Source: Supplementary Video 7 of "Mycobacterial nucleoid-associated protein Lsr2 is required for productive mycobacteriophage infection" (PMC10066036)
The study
The authors use live-cell fluorescence microscopy of Mycobacterium smegmatis to follow phage infection in single cells and populations, and test what the host nucleoid-associated protein Lsr2 does in it.

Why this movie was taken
It follows phage DNA at very low phage dose. M. smegmatis mc2 155 carrying lsr2 and expressing MalI-mNeonGreen (green) grows in a CellASIC microfluidic chamber at 37 °C under flowing medium and receives a short pulse of dilute (10^5 p.f.u./ml) Fionnbharth-MalO phage. Each phage genome carries seven MalO sites that bind MalI, so green can mark phage DNA; unbound protein is diffuse in the cytoplasm. Most uninfected cells also have at least one green focus near a pole, probably aggregated protein. Phage particles are stained with SYTOX Orange (red). Single panel, fluorescence over phase contrast (grey), ×100 objective. Printed clock 00:00 to 08:38, read as h:min; 75 frames, so about 7 min apart (calculated). Scale bar 5 µm.

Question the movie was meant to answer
Where and when do red and green signals appear in a cell exposed to phage, and how do the green signal and the cell change over time?

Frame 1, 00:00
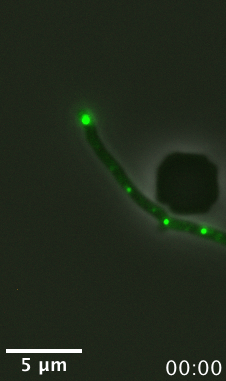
The system is *Mycobacterium smegmatis*, a rod that elongates by adding new envelope at its poles, about to meet Fionnbharth-MalO, a phage that must attach to that envelope and pass its DNA into the cytoplasm. Each particle should arrive as a SYTOX Orange point, because the dye stains the genome packed in its capsid. Once inside, the genome offers seven MalO sites, and MalI-mNeonGreen binding them should turn dispersed protein into a focus, which would grow if the phage DNA replicates. At this low dose, a cell will probably meet one phage or none, so the movie can test where a single genome enters and what follows. The host supplies Lsr2, a nucleoid-associated protein that is not labelled here, so its part can only be inferred.

For now the bacteria look uninfected: no SYTOX Orange particle is visible on them, and most MalI is dim and spread through the cytoplasm. The brightest focus sits at the free pole, as expected of aggregated protein. The smaller foci along the rod are probably aggregates too; the one at the bend beside the chamber pillar may mark a junction between sister cells. Existing foci therefore cannot be read as phage DNA; a new one, following a particle's arrival, could be.

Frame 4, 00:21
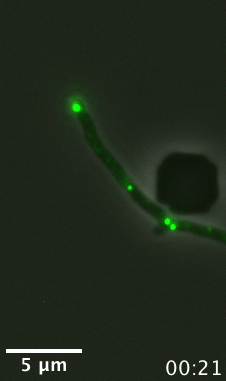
The bacteria are still growing, with no sign of infection: no SYTOX Orange particle sits on either cell. The free pole has advanced about 0.7 µm, and almost all of that length lies between the tip and the small focus along the rod, which itself shifts only about 0.15 µm. Polar elongation therefore explains most of the advance, with little sliding. The bright polar focus travels farther, about 1 µm, and closes in on the tip, so it moves inside the cytoplasm and is not fixed to the wall. At the bend, the side stub has lengthened, probably one sister's pole growing past the other, which supports a junction there.

The second focus now beside that junction is probably not a newly arrived phage genome. The bright focus farther along the neighbour held its place until 00:07. By 00:14 a dimmer focus lay between there and the bend, and now a bright one sits at the junction. A mobile MalI aggregate reaching a pole would explain this, though 7-minute sampling cannot prove it is the same focus. Moving or brightening MalI alone is therefore weak evidence of phage DNA.

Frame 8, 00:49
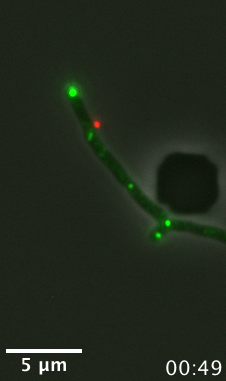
A phage has docked on the longer cell and has probably delivered its DNA. By 00:42 one SYTOX Orange particle sits on the side wall, away from the pole, with no new MalI-mNeonGreen focus beside it. By 00:49 a short, elongated MalI focus lies about 1 µm away inside the cell, where MalI had been diffuse. A new focus this close, within about 14 minutes of arrival, fits MalI occupying the MalO sites of an entering genome, better than a roaming aggregate, although persistence or growth would be stronger evidence. The particle stays bright, so capsid dye does not yet report DNA release; retained dye, incomplete ejection or clustered phages could explain this.

The cell keeps growing: the particle stays put while the tip moves about 0.4 µm farther from it, favouring polar elongation over sliding. The junction foci merge and separate, and one enters the lengthening stub, consistent with mobile aggregates.

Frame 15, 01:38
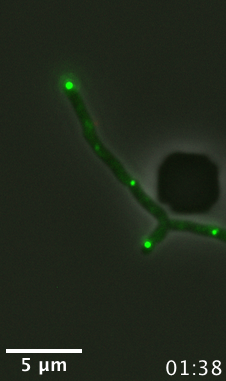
The phage appears to breach the envelope of its host, and the host's growth falters at the same moment. By 00:56 SYTOX Orange spreads through the infected cell, patchily and sparing the polar cap, as if staining nucleoid. It holds until 01:10, falls to about a quarter by 01:24 and is gone by 01:38. The dye normally does not cross intact membranes, so DNA entry probably let in dye left from the phage pulse. Dye carried from the capsid could contribute, but the particle stays bright while the cell fills.

The host was lengthening steadily until 00:56; by 01:03 it has shortened by about 0.1 µm, and it regains that length only by 01:24, while the neighbour's pole keeps extending. The polar MalI focus also draws back about 0.4 µm from the tip, then returns. A leak that briefly cost turgor would explain this. Renewed growth shows that the cell recovered; the fading dye alone cannot show resealing, because free dye may also have washed away.

The stain stops at the small mid-rod MalI focus, suggesting a septum there: what I called one longer cell is probably two cytoplasms, only one breached.

The particle fades sharply between 01:10 and 01:24, as expected if its genome leaves, though dye loss or bleaching could do this. The nearby MalI focus becomes round and bright by 01:03, then disperses by 01:17, so delivered DNA is still the likelier reading but not a secure one. The faint focus at 01:38 is another candidate genome, without amplification yet.

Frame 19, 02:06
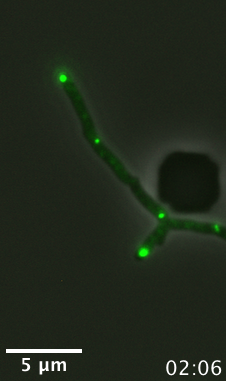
The infected host and its sister now seem to be physically separating, which supports the septum I inferred from where SYTOX Orange stopped. A shoulder forms there by 01:59 and sharpens by 02:06, as the new poles come out of line. The septal MalI focus fades from 01:52 while one at the sister's other pole, by the bend, appears and brightens. One aggregate may have moved, or MalI dispersed and reassembled.

In the host, the faint candidates flicker until 01:59; then a compact, bright MalI focus stands near mid-cell at 02:06, roughly 1 µm from the entry site and only about 0.6 µm from where the first focus dispersed. This could be the delivered phage DNA gathering MalI as its MalO sites multiply, but the sister, which showed no dye entry, gained a focus over the same interval, so one frame cannot exclude aggregation. Sustained enlargement would distinguish them.

The particle's last trace disappears after 01:45, while the host tip advances about 0.5 µm: any infection has not yet stopped growth.

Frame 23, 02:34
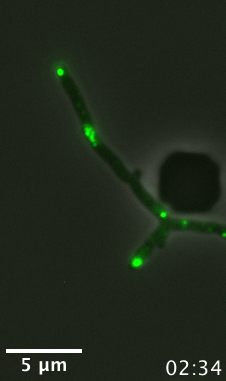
The phage genome is now probably replicating in the host, and its copies stay together in one mid-cell zone. The single MalI focus of 02:06 becomes a close pair by 02:13, then a cluster, and by 02:34 a lobed patch about 1.3 µm long. By 02:27 the cluster lies within about 0.3 µm of the spot where the first focus stood beside the particle, which favours one delivered genome behind both. Each new genome would add seven MalO sites, so a spreading, multi-part patch fits amplification better than the aggregation I could not exclude earlier. The sister supports this: its focus by the bend stays single and compact. The host cytoplasm also loses about half of its diffuse MalI around the patch, as expected if the growing DNA draws free MalI out of solution; the sister's falls much less. Copies remaining clustered suggests something confines them, perhaps host proteins, but Lsr2 is not visible here.

Replication becomes visible more than an hour after the dye leak, then expands within about 28 minutes. Meanwhile the host tip advances about 0.5 µm, and the shoulder between the sisters grows into a side stub, probably a new pole pushing past its neighbour. Infection has not yet stopped envelope growth.

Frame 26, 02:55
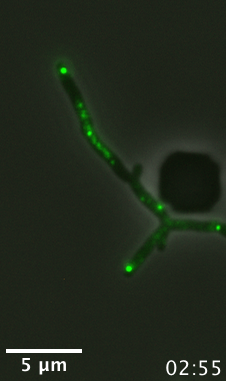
Phage DNA is now spreading through the host in many small clusters, so the compact replication zone of 02:34 is opening out. The MalI-mNeonGreen patch lengthens in both directions by roughly 1 µm per frame, to about 4.5 µm, or half the cell, as its lobes separate into a chain of dimmer foci. Continued replication probably pushes copies along the rod; the dimming fits a limited MalI pool shared among more MalO sites, although dispersal of existing copies would also contribute. My suggestion of confinement needs softening: the genomes still form one central stretch, but its borders move.

Both ends of the host remain dark between the foci and the poles, consistent with depleted free MalI. The sister keeps more diffuse MalI and shows only small, shifting foci, so infection still appears restricted to one cytoplasm.

The host tip gains about 0.25 µm, while the uninfected neighbour's free pole gains about 0.6 µm and the stub lengthens. Its cytoplasm matches the sister's, so it is probably her new pole. Host elongation is slowing, but the cell has not lysed.

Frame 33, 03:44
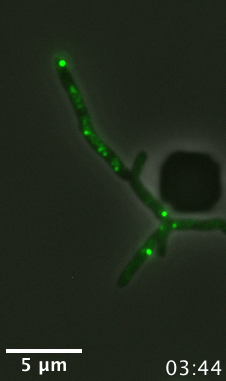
The phage replication zone is still expanding, but more slowly, and it now resembles a set of clumps rather than an even chain. The stretch of MalI foci lengthens from about 4.5 to 6.2 µm, mostly by 03:16, and fills roughly two-thirds of the host. By 03:44 the foci gather into larger, hazier groups with dark gaps, while one bright focus stays near the bend. Genome copies may be bundling locally, perhaps around assembly sites, but capsids and packaging are not visible. The slowdown could mean less replication, less room, or too little MalI to mark new copies.

The host tip gains only about 0.35 µm, mostly by 03:30, whereas the sister's stub gains about 0.9 µm and the neighbour's free pole 0.8 µm. Infection is therefore probably slowing elongation. The host keeps its full outline and its MalI, so it has not burst.

In the neighbour, a focus brightens at the pole, then leaves it, ending about 3 µm behind the tip without multiplying. This supports a mobile aggregate, and shows such foci do not reliably mark poles.

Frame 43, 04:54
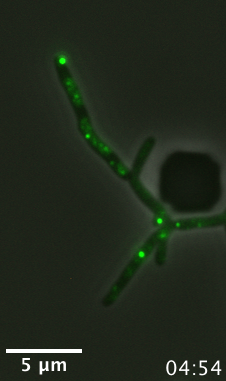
Phage replication in the host is probably near its plateau, while the host itself has almost stopped growing. The MalI-marked stretch gains only about 1 µm in 70 minutes, to roughly 7 µm, mostly toward the two ends. The clumps seen at 03:44 persist: one group lies behind the tip, one at the bend and one beside the septum, with dark gaps between, and the bright bend focus hardly moves. Phage genomes are therefore probably held in fairly stable territories. The gaps might contain compacted host DNA or MalI-excluding assembly sites, but neither is labelled.

The host tip advances only 0.1 to 0.2 µm, against about 1.2 µm for the sister's stub and 1.6 µm for the neighbour's pole, strengthening the case that infection arrests elongation. The host keeps its outline, its contrast and its MalI, so lysis has not begun. The neighbour's focus shifts well over 1 µm tipward by 04:40, then partly back, without multiplying, as a mobile aggregate would. The sister's other pole also starts to protrude past the bend junction.

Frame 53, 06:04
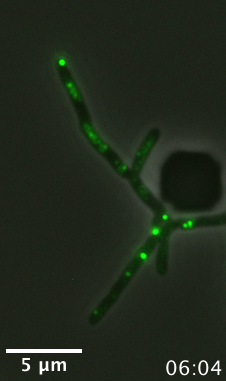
The sister has now probably become infected too, and phage DNA is replicating inside her. Her stub holds one bright MalI focus near its tip by 05:22, a multi-part patch by 05:43, and foci along its length by 06:04, with faint ones entering her main body. That body darkens from 05:22 and is darkest at 05:43, as if MalI is drawn to new MalO sites. This supports the stub sharing her cytoplasm and overturns my view that infection stayed in one cell. No SYTOX Orange particle precedes it. Unstained progeny from a burst elsewhere, or DNA crossing an incompletely sealed septum, could explain this; neither is visible.

The stub gains about 0.6 µm, nearly all by 05:43, then almost stalls, while the neighbour's pole gains 1.5 µm, so infection again seems to halt elongation. The first host neither grows nor lyses; its phage DNA contracts into tighter clumps, perhaps as genomes condense or are packaged.

The cell beyond the bend may be starting the same course. Faint foci appear by 05:36 and become a bright pair by 05:50, and diffuse MalI along the rest of the cell is falling by 06:04, as in the host when its first focus grew. An onset so close to the sister's points to a shared, unseen source of phage.

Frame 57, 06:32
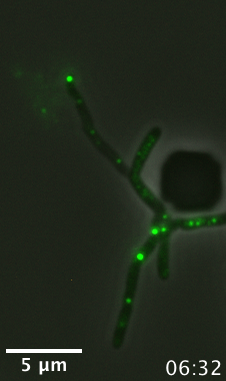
The first host has now lysed, completing its infection about 5 h 50 min after the phage docked. It is intact at 06:25; by 06:32 it is a pale, thin ghost, its tip has recoiled about 1.2 µm, and a MalI cloud lies beside the tip. This fits envelope rupture, probably near that end, with turgor loss expelling cytoplasm and phage DNA. Progeny are probably released but carry no dye to reveal them. The ghost takes up no SYTOX Orange, so free dye is probably gone from the medium and an unstained cell cannot be assumed intact. The polar focus stays on the ghost, as an aggregate might.

The sister remains intact and packed with small foci, so her cytoplasm is separate. The cell beyond the bend is now very probably a third infected cell: its pair becomes three foci by 06:18, its distant cytoplasm has lost over half of its diffuse MalI, and by 06:32 a chain of foci spreads over about 1.5 µm into that darkened region. Both infections began before this lysis, so this burst cannot have caused them.

The neighbour pivots abruptly by 06:11 at its bright focus, probably daughters snapping apart after division, and its tip then advances about 0.6 µm, consistent with an uninfected cell.

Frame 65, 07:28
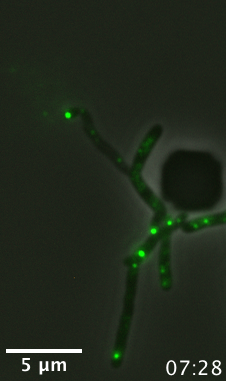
The ruptured host now behaves as an unpressurised envelope: its tip end folds and crumples while its base stays anchored. Its tip swings about 2.4 µm toward the base, mostly by 07:07, carrying the polar MalI focus, while foci in the basal half hold still. The released cloud thins, probably by diffusion and flow.

The sister remains intact and hardly elongates, and her many fine foci gather into hazier clumps, as the first host's did before lysis; she may be entering the same late stage.

The cell beyond the bend strengthens as a third infection. Its foci spread along the rod to the limit of view by 06:53, into cytoplasm that had been drained of diffuse MalI, and then settle into a few stable, hazier groups, much as the first host's chain became clumps. Its pole separates from the junction by 07:00, consistent with division, and a small arm grows out on the junction side.

The short pole below the junction gains about 0.7 µm and keeps its diffuse MalI, so its cell seems uninfected. Two foci near its tip at 07:28 could be aggregates or early phage DNA. The neighbour's tip gains about 1.3 µm, with a new bright focus just behind it by 07:21, and a side pole emerges where its daughters snapped apart, supporting that division.

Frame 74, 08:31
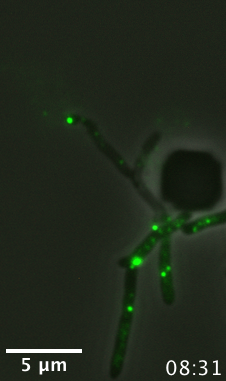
The sister has now lysed too, confirming her infection was productive enough to break the cell. She is intact at 08:24; by 08:31 her stub and main body pale together, consistent with one shared cytoplasm, her foci are largely gone, and faint released MalI lies beyond the stub tip. Her lysis comes about 3.2 h after her first bright focus, against 4.4 h in the first host.

Both of the neighbour's daughters now look infected. In the one nearest the bend, fine foci appear by 07:49 in the small arm beyond the junction, probably her other pole, and fill her body from the junction toward the hinge by 08:17; the large focus at the hinge also swells, but it had swollen and shrunk before, so it is weaker evidence. In the other daughter, the bright focus near the tip moves about 3 µm inward while fine foci spread behind it. Ahead of it the cytoplasm loses most of its diffuse MalI by 07:49, then fills with signal again as the zone advances, the same order as in the first host. Her tip growth slows after 07:56. Both begin about 70 to 85 minutes after the 06:32 burst, close to the first host's delay from docking to replication, so its progeny could be the source, though no arrival is visible.

The short pole still gains about 1 µm, and its foci flicker without multiplying, favouring aggregates.

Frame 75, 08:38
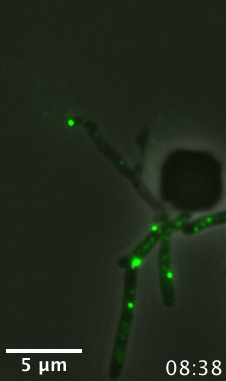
The lysed sister now goes slack, as the first host did: having lost turgor, her stub narrows, bends and swings about 0.8 µm toward the first host's ghost, while her main body stays pale and anchored between it and the bend. Her MalI-marked phage DNA is almost gone from the envelope, and the faint material outside the stub fades, probably by diffusion and flow. This supports true rupture rather than bleaching or MalI leaving its sites.

In the short pole, the two foci seen at 08:31 become one brighter focus, by merging or by overlapping in projection. Replicating genomes should multiply, so aggregates remain the better reading.

The neighbour's daughters change little: the one nearest the bend keeps her large focus and fine foci without lysing, and the other keeps her line of foci while her tip does not advance measurably. The cell beyond the bend holds its groups of foci and also stays intact. The movie therefore ends with two productive infections completed and probably three more under way, with only the short pole's cell looking uninfected.

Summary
Fionnbharth-MalO uses one *M. smegmatis* cell to copy its genome, then breaks it open. A SYTOX Orange particle docked on the host's side wall by 00:42, and dye filled the host from 00:56 while its growth paused, probably through a brief envelope leak. MalI-mNeonGreen binds phage MalO sites, so a focus that persists and multiplies reports replicating DNA. A first focus beside the particle (00:49) dispersed by 01:17; one returned within about 0.6 µm at 02:06, became a patch about 1.3 µm long by 02:34, then a chain of about 4.5 µm by 02:55, while diffuse MalI drained from the cytoplasm. Spread slowed toward 7 µm by 04:54 as foci gathered into clumps and host elongation nearly stopped. The host lysed by 06:32, about 5 h 50 min after docking, releasing MalI-marked material. Its sister showed infection from 05:22 and lysed by 08:31. The cell beyond the bend was probably infected from about 05:36, and both daughters of the neighbour from about 07:45. Lsr2 presumably meets phage DNA in these cells, but it is unlabelled, so its role remains unseen.

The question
The movie answers most of this. SYTOX Orange appears first as a point on the host's side wall (00:42), then through that host's cytoplasm (00:56–01:10), falls to about a quarter by 01:24 and is gone by 01:38. MalI's first nearby focus (00:49) fits delivery of one genome, and replication later starts from nearly the same place, but the focus is lost from view between 01:17 and 02:06, so continuity is likely rather than proven. Later stages are clear: a mid-cell focus (02:06), a patch (02:34), a chain (02:55), clumps (03:44–06:25), then release at lysis (06:32). The host elongates early, pauses at entry, slows as phage DNA spreads, nearly stops, then becomes a slack ghost. Existing mobile foci and invisible later phages limit certainty, and copy number cannot be read directly.

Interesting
Infection nearly halts polar elongation long before lysis. From 03:44 to 04:54 the host gained 0.1 to 0.2 µm, against 1.2 µm for the sister's stub and 1.6 µm for the neighbour. Phage may divert resources or block envelope synthesis. I am confident of the slowing, not its cause; fluorescent D-amino acid labelling of many infected cells would test it.

SYTOX Orange enters one cytoplasm just as that cell shortens by about 0.1 µm and stops growing for about 20 minutes, while its neighbour grows on. This suggests a leak that briefly cost turgor. I am moderately sure; dye carried by the phage could contribute. The ghosts took up no dye, so dye had probably left the medium and its fading does not show resealing. A second impermeant dye kept in the medium, with unstained phage, would test this.

The sister and the cell beyond the bend became infected within about half an hour of each other, before any lysis in view and with no visible particle, so unstained progeny from outside the field are the likeliest source; transfer across the septum is harder to reconcile with two cells. The sister reached lysis faster (about 3.2 h from first bright focus, against 4.4 h). Several phages at once could explain that: in the authors' high-dose movie, cells carrying many particles lysed roughly 3 to 4 h after docking. My confidence is low, with so few cells; two differently marked phages would distinguish these.

